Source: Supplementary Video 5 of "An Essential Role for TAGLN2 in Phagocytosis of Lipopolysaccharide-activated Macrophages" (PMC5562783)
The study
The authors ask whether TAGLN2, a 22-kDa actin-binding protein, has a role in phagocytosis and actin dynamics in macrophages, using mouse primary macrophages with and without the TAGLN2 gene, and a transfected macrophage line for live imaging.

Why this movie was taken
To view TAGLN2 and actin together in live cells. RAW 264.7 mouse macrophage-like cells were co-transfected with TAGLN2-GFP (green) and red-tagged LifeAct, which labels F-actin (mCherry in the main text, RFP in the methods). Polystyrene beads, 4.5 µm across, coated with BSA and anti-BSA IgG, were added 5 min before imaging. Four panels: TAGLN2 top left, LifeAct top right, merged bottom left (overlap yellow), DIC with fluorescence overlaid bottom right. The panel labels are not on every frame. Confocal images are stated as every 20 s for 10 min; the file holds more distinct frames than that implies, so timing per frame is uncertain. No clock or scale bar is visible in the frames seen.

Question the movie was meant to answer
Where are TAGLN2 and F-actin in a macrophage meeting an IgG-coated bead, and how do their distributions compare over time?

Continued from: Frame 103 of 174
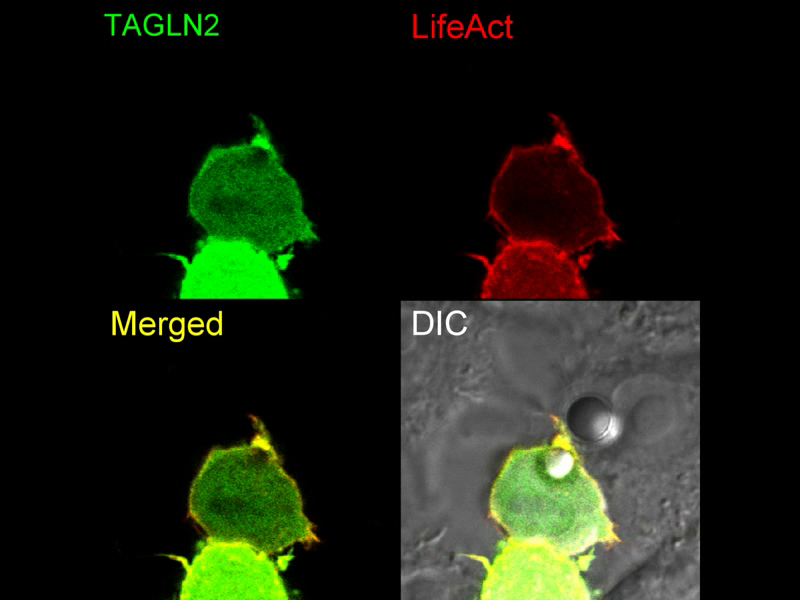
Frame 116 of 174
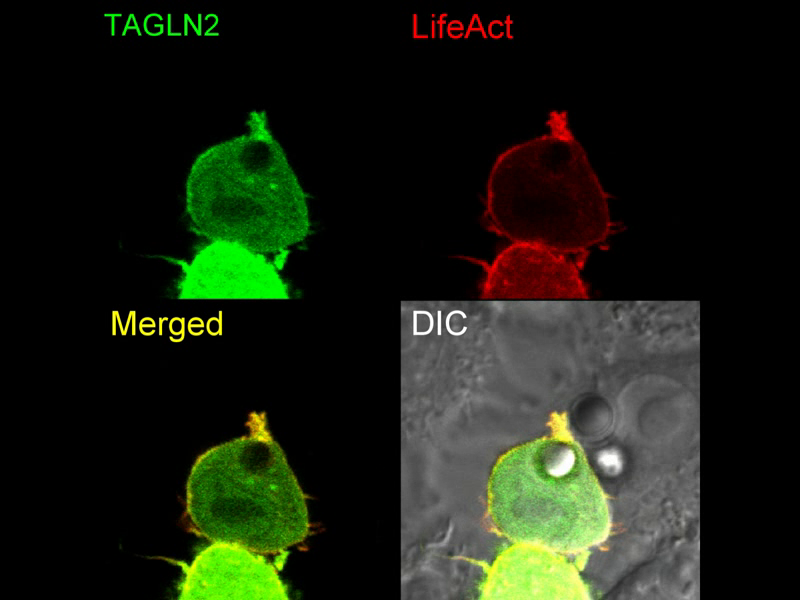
The macrophage now holds the bead in what looks like a phagosome, while rebuilding actin outside it. The TAGLN2-poor space gradually grows into a full disc matching the bead, bounded outward by a continuous cortex. Neither protein forms a distinct coat on its inner side, which fits a phagosome that has shed its actin and TAGLN2. The probable nucleus also becomes clearer as a dark oval, so the section may simply be cutting the cell at a better level; sealing remains unproven. Small spots bright in TAGLN2 but poor in LifeAct appear beside the disc and between it and the nucleus, perhaps vesicles or aggregates coming into the section.

Over the bead, the thin tail steadily thickens into a stalk with a frayed tip, and TAGLN2 increases with LifeAct, so the earlier dismantling was not final. The stalk lies beside the second bead, perhaps probing its IgG, but that bead barely moves, giving no further support for reeling in. Another refractile particle, possibly a third bead, separates from it and nears the flank without a visible actin response.

The opposite knob flattens, leaving thin spikes that are LifeAct-rich and TAGLN2-poor, as before.

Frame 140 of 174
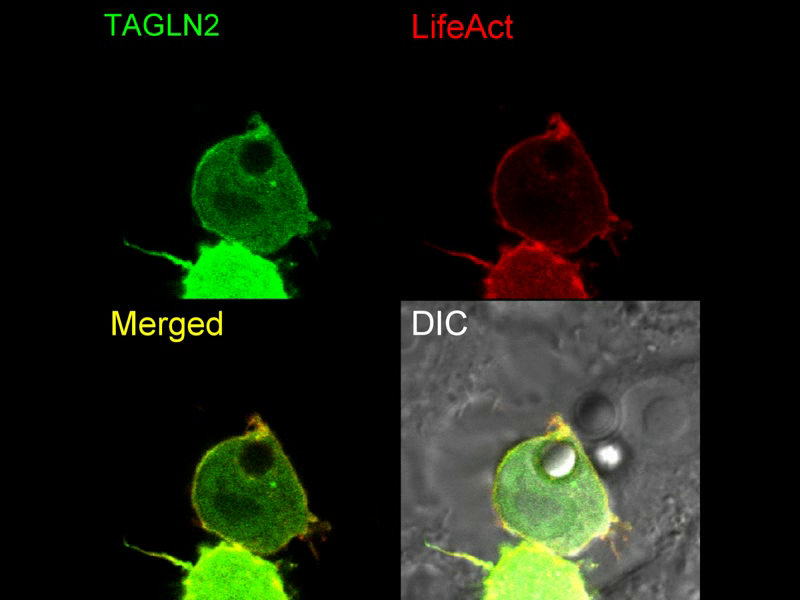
The macrophage keeps its bead in the probable phagosome while resorbing the actin stalk outside it. The stalk thins and shortens into a broad-based peak, and LifeAct and TAGLN2 decline together by more than the whole cell fades, probably as filaments disassemble and membrane is drawn back. Late in the interval the tip opens into a small loop, perhaps a folding ruffle, whose edge is LifeAct-rich. The second bead hardly moves as the stalk withdraws, which further weakens my reeling-in idea.

The TAGLN2-poor disc still lacks a continuous, cortex-like coat of either protein. However, a small LifeAct spot with some TAGLN2 gradually brightens against its inner edge, perhaps local actin on the phagosome or on a vesicle docked there. A separate TAGLN2-bright, LifeAct-poor spot persists deeper in the cytoplasm.

Surface probing continues elsewhere. A fine LifeAct-rich spike lengthens from the shoulder away from the loose beads, then almost vanishes. Near the neighbour, a small knob abruptly splays into spikes with TAGLN2 mainly at their base. The neighbour loses the tufts beside this contact, but its long projection extends and carries strong TAGLN2. Thin protrusions therefore do not inherently exclude TAGLN2; expression level probably affects its visibility there.

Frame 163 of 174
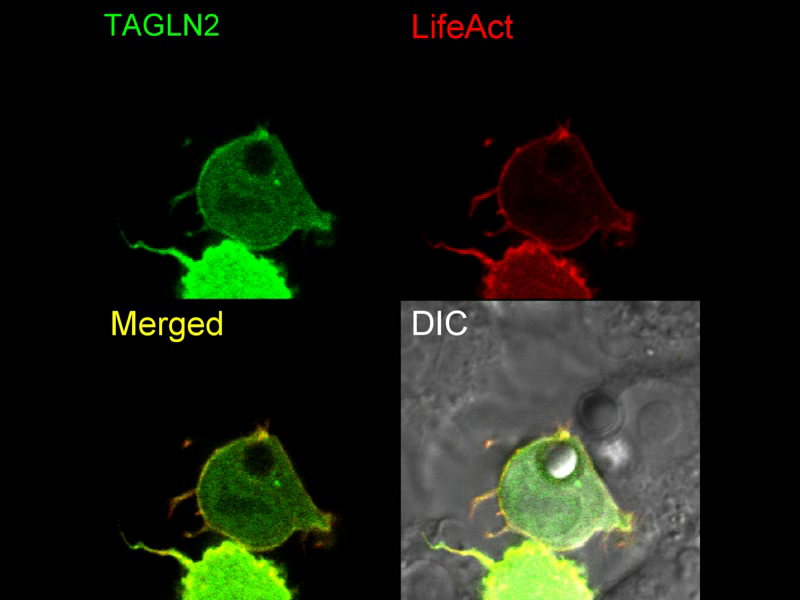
The macrophage has shifted most of its visible actin work from the finished cup to its margins. The peak over the bead keeps shrinking to a small tuft with a fine spike, with LifeAct and TAGLN2 falling together. The bead stays in place inside its TAGLN2-poor disc, still without a continuous coat of either protein. The small spot of LifeAct and TAGLN2 on the disc's inner edge peaks early in the interval, then fades, so any actin assembly at the phagosome stays local and brief. The deeper, LifeAct-poor TAGLN2 spot persists.

Near the neighbour, the splayed spikes steadily become a broad, tapering protrusion. TAGLN2-filled cytoplasm enters its base, while both proteins concentrate at the tip. The flank between it and the bead straightens, as if under tension, so the cell may be spreading or starting to polarise that way.

On the opposite flank, one spike lengthens gradually, then a longer, bent one appears late. Both are LifeAct-rich, with fainter but detectable TAGLN2, favouring reduced abundance over exclusion. Isolated LifeAct-rich pieces beyond the edge are probably filopodia crossing the optical section, so some of this sudden growth may be movement into focus.

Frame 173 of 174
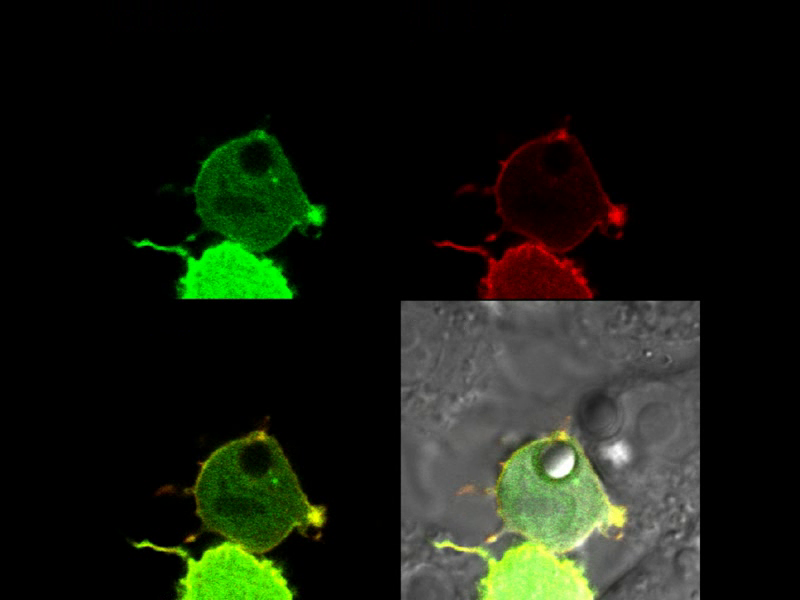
The macrophage pulls back the protrusion near its neighbour and gathers its actin into a dense knob, so my suggestion that the cell was spreading or polarising that way now looks wrong. The taper shortens gradually as its tip brightens, then abruptly condenses late in the interval, while the adjoining flank rounds outward as if tension has eased. LifeAct and TAGLN2 rise together there but not across the cell, which suggests local filament accumulation, either by new assembly or by ruffles folding together. A small loop below the knob fits a folding ruffle. TAGLN2 can therefore concentrate strongly with F-actin without a bead.

The bead stays in its TAGLN2-poor disc without a distinct coat of either protein, and only a small actin tuft remains outside, so the probable phagosome is stable, though sealing is still unproven. Opposite, the bent spike fades to a detached-looking, LifeAct-rich piece, through retraction or loss of focus.

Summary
Antibody on the bead engages the macrophage's Fcγ receptors, which are known to trigger actin assembly that pushes membrane around the target. Times are frame numbers. The file holds 80 distinct images, each shown about twice; they would be about 7.6 s apart if they span the stated 10 min, but would last about 26 min at the stated 20-s interval. The order is firm, the minutes are not.

Through frame 23, the macrophage held the bead in a shallow, lopsided cup while remodelling ruffles and spikes elsewhere. By frames 30–34, an arm rose along the bead and a continuous actin crescent formed beneath it. By frames 42–53, the base cleared as the bead sank about 2 µm, leaving two dense patches, probably a ring in cross-section. The patches converged and merged by frames 64–75, and the bead was drawn in about 3 µm more, fastest around frames 75–83. By frames 81–103, it lay inside the cell outline, but the section had largely left the bead, so the thinning of actin outside it is less certain. From frame 116, it occupied a stable probable phagosome without a continuous coat, while actin activity moved mainly to the margins. Sealing was never shown.

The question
The movie answers partly. TAGLN2 occupies the cytoplasm and F-actin-rich cortex from the start (frame 1). It becomes concentrated with LifeAct in the crescent (frame 34), the patches beside the bead (frame 53) and the closing cap (frame 75). It leaves the cup base with F-actin, and neither protein continuously coats the final phagosome (frames 116–173). For equally bright LifeAct, TAGLN2 is no stronger in the cup than at the ordinary cortex, though cytoplasmic TAGLN2 adds to the cortical signal. It also accumulates in a bead-free knob (frame 173), so enrichment is not cup-specific. TAGLN2 is relatively weak in thin spikes and stronger in the cytoplasm. One transfected cell followed through uptake, saturated patches, a single section and a fall of more than half in both cytoplasmic signals, probably bleaching, cannot establish binding, recruitment order or function.

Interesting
TAGLN2 was about two thirds as strong in the bridge closing the cup as in the rest of the cup for equal LifeAct (frames 58–71), then matched it (frame 77). In thin spikes it was about half its cortical level. In another of the study's movies, of a PMA-treated cell, parts of the thin outer ruffles are also LifeAct-rich and TAGLN2-poor. It may load onto older or differently organised filaments. Confidence is moderate for the imbalance, low for the cause, since cytoplasmic volume, expression and section thickness matter. Test with ratio imaging against soluble fluorescent protein, unsaturated and fast, plus an actin-binding mutant.

A bleb beside the cup filled with TAGLN2 while LifeAct was poor (frame 53), later gaining a faint LifeAct rim. This suggests a mobile TAGLN2 pool and local cortical weakness or pressure during engulfment. Confidence is moderate for the pool, low for the link to engulfment. Test with FRAP, a membrane marker and myosin inhibition.

A LifeAct spot with some TAGLN2 brightened on the phagosome's inner edge and faded (about frames 127–153), and a TAGLN2-bright, LifeAct-poor spot persisted nearby from frame 116. The first may be local actin on the phagosome or a docked vesicle; the second a vesicle-associated pool or an overexpression aggregate. Confidence is low. Test with endogenous tagging and endosome or lysosome markers.

